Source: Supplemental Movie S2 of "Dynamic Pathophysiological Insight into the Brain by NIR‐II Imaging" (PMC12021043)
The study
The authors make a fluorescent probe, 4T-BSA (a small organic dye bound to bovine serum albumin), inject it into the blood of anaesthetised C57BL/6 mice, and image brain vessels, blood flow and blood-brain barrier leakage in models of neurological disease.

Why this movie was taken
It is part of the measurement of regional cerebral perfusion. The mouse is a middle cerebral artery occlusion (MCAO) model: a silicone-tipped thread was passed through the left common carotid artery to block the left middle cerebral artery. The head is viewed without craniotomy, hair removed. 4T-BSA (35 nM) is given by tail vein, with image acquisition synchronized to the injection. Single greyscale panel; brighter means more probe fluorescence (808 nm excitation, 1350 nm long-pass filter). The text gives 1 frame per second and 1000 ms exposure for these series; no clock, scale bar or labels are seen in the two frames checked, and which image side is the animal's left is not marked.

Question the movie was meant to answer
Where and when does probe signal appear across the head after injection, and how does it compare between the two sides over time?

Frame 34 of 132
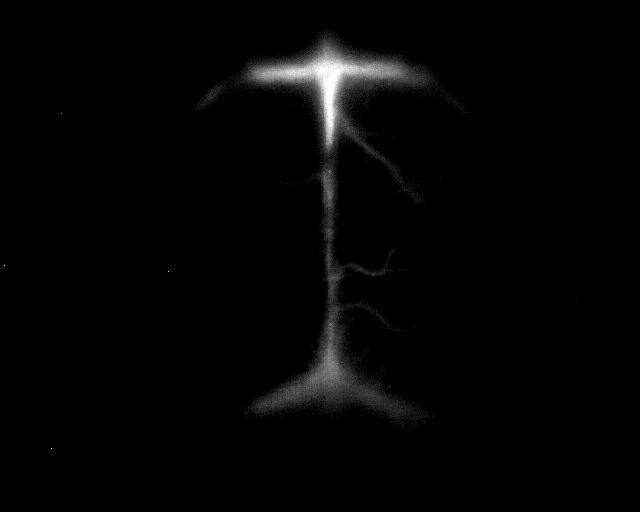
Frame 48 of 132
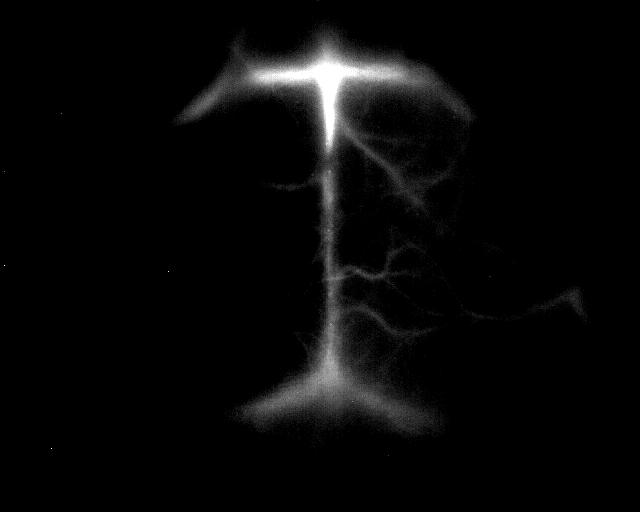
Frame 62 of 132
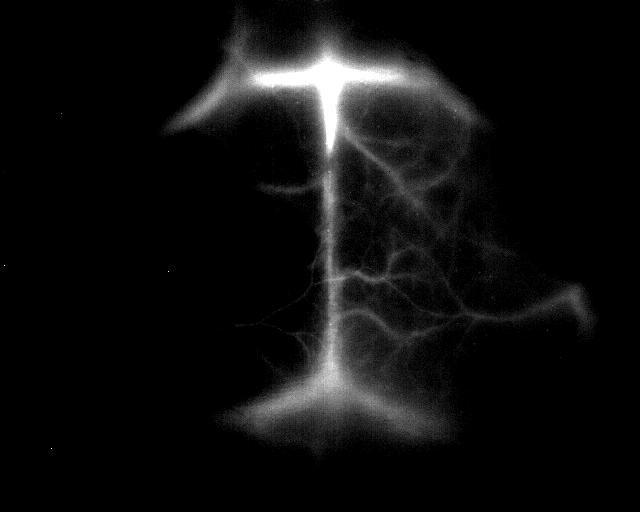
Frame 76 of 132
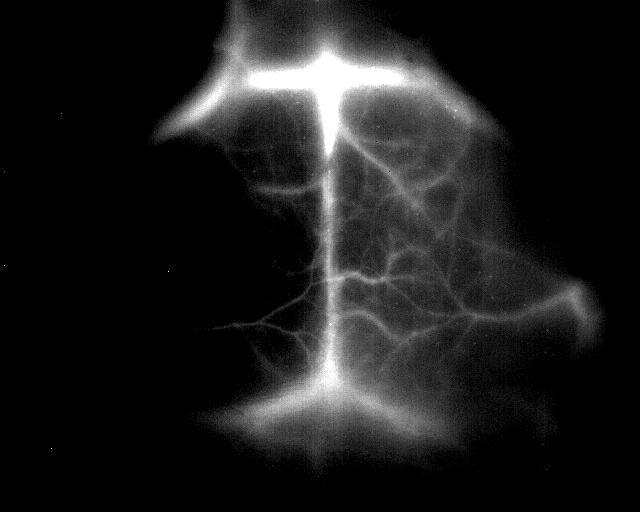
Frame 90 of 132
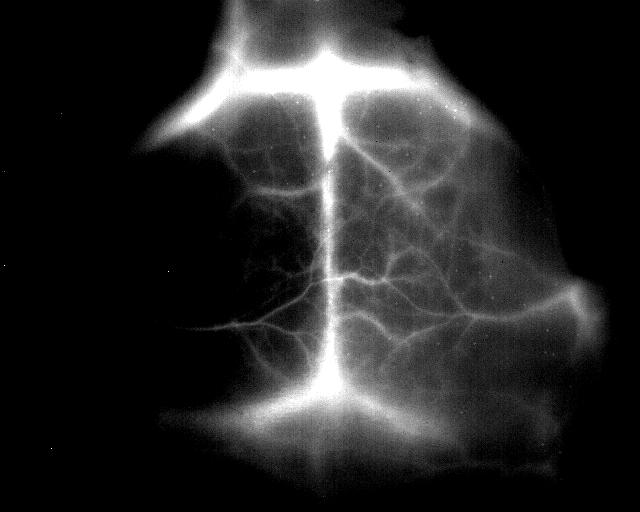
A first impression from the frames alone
A vessel seems to cross the midline and link the two hemispheres' veins: possible venous backfilling. Seen: by about frames 42-48 the base of the better-filled vein looks like a line continuing across the sagittal sinus. By frames 58-62 a stub leaves the other side at the same level and becomes one of the two medial limbs of the slow-filling vessel. Known: cerebral veins lack valves, so reversed flow is possible. Inference: labelled blood could enter the poorly perfused hemisphere's vein from the sinus or from the opposite vein, because little blood is coming from its own capillaries. This would explain filling from the medial end without an arterial collateral, an option the notes do not consider. Two ordinary veins entering the sinus opposite each other would look similar.

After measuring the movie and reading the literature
A fine vessel line crosses the brain's midline
In one mouse with a blocked brain artery, a fine vessel line can be followed across the midline blood channel into a slow-filling vessel on the poorly supplied side, which fills from the midline outwards, but the movie cannot show whether blood really crosses or flows backwards.

The decisive tests are missing: flow direction, depth, vessel identity and a sham movie. What follows is one junction in one mouse.

When the middle cerebral artery is blocked, the cortex beyond it sends little blood into its veins. The first reader saw a vessel line apparently crossing the sagittal sinus and asked whether the starved side's vein is filled backwards from the midline.

The line is there. After drift correction, it runs from the base of the well-filled right vein over the sinus into the upper limb of the slow left vessel. Compared with paths at 138 other rows, it is the strongest crossing in 12 of 12 time windows and gap-free in 8 of 12, all from frame 48; the lower right limb shows no such crossing. It narrows from about 7 to 4.5 px, and a second, fainter line seems to cross higher up.

The filling order is also real, with a correction. The movie is clipped at black, so dim vessels always appear late. Against right-side patches of equal final brightness, 14 of 19 segments of the left limb and trunk are late, and 0 of 25 along the right vein. The half-rise delay is only +1 to +2 frames beside the sinus, growing to +19 at the outer end. Two results blur this: the quarter-rise delay is already +7 close to the sinus, and the right vein has a mild outward rise within the normal range. Much of the stub's apparent lateness is a display effect.

This is not backward flow shown. If the left vessel normally drains laterally, like its apparent mirror on the right, outward filling is its ordinary direction, with label from medial cortex keeping its anterior cerebral supply. I favour this at about 40%. Against it, the left trunk narrows laterally instead of widening, and the upper limb shines over nearly dark tissue, as an imported supply would. Backfilling from the sinus or opposite vein gets about 25%; against it, both left limbs fill from the sinus side and only one has a crossing line, and the lower limb lies in partly lit tissue. An arterial collateral, the authors' reading of other vessels in this model, gets about 20%, and chance overlap in a projection about 15%.

The paper uses the movie only for left-right perfusion and does not mention the line; Figures 3-6 were opened, Figure S9 could not be displayed. Methods leave unclear whether the artery had been reopened. Neither other movie can test the idea. Late cortical-vein filling after arterial occlusion is known in patients (PMC8060485); what remains new is one vessel's fill order and one midline line, cause untested.

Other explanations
(1) Backfilling from the sinus or opposite vein through a crossing vein (the reader's idea), about 25%. For: crossing path strongest in 12 of 12 windows and gap-free in 8 of 12; small excess delay at the midline end; dark tissue around the upper limb. Against: no flow direction; both left limbs (2 of 2) fill from the sinus side and only 1 of 2 has a matching line; T25 excess of +7 already at x314; the lower limb lies in partly lit tissue (0.29-0.44); the right-to-left order on the line is confounded by taper and clipping.
(2) Arterial collateral filling the occluded territory backwards, about 20%. For: expected in MCAO; the authors' reading of small vessels in Fig 5; medial-to-lateral front. Against: lights after the sinus; its course mirrors a vein.
(3) Superposition: two inlets facing each other, or a dural, skull or scalp vessel over the sinus, about 15% as the whole account. For: no depth; a second line seems to cross higher up. Against: accurate alignment, no gap from frame 48.
(4) Display-threshold artefact alone: rejected for the outer trunk (+9 to +19 frames at matched brightness), but it explains most of the late T50 of the stub next to the sinus (+1 to +2).

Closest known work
Nearest opened: PMC8060485 (passages): cortical veins fill late on the affected side in patients with MCA stenosis or occlusion, and the authors mention extensively communicating venous collaterals. Same: late ipsilateral venous filling. Left as new: fill order along one vessel and a midline line, in one mouse. PMC11634616 (opened, one passage): human bridging veins may enter the sagittal sinus in a retrograde or hairpin direction; anatomy only. PMC6735390 (opened, passages): NIR-II before and after MCAO shows missing vessels, no fill order in the passages read. PMC11803314 (opened, passages): NIR-II shows inferior cerebral veins and sagittal sinus in normal mice. Abstracts only: PMC5137111 (delayed late cortical vein filling in stroke), PMC11315756 (collateral venous pathways when tumours block the sagittal sinus). No search returned midline venous backfilling in mouse MCAO, but the searches reach titles and abstracts of open papers only.

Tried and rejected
A delayed-copy model of the sinus curve with a common black offset fitted poorly (residuals mostly 8-17 grey levels), so brightness-matched references were used. A single-frame display gain jump near frame 76 was rejected: the sinus rises over about 13 frames; a smooth gain change or second injection surge cannot be separated. Uncorrected lighting order along the crossing line was not used for direction. The claim that lateral widening proves lateral drainage was dropped: the left trunk narrows laterally. No speeds are given because the frame interval is not verified in the file.

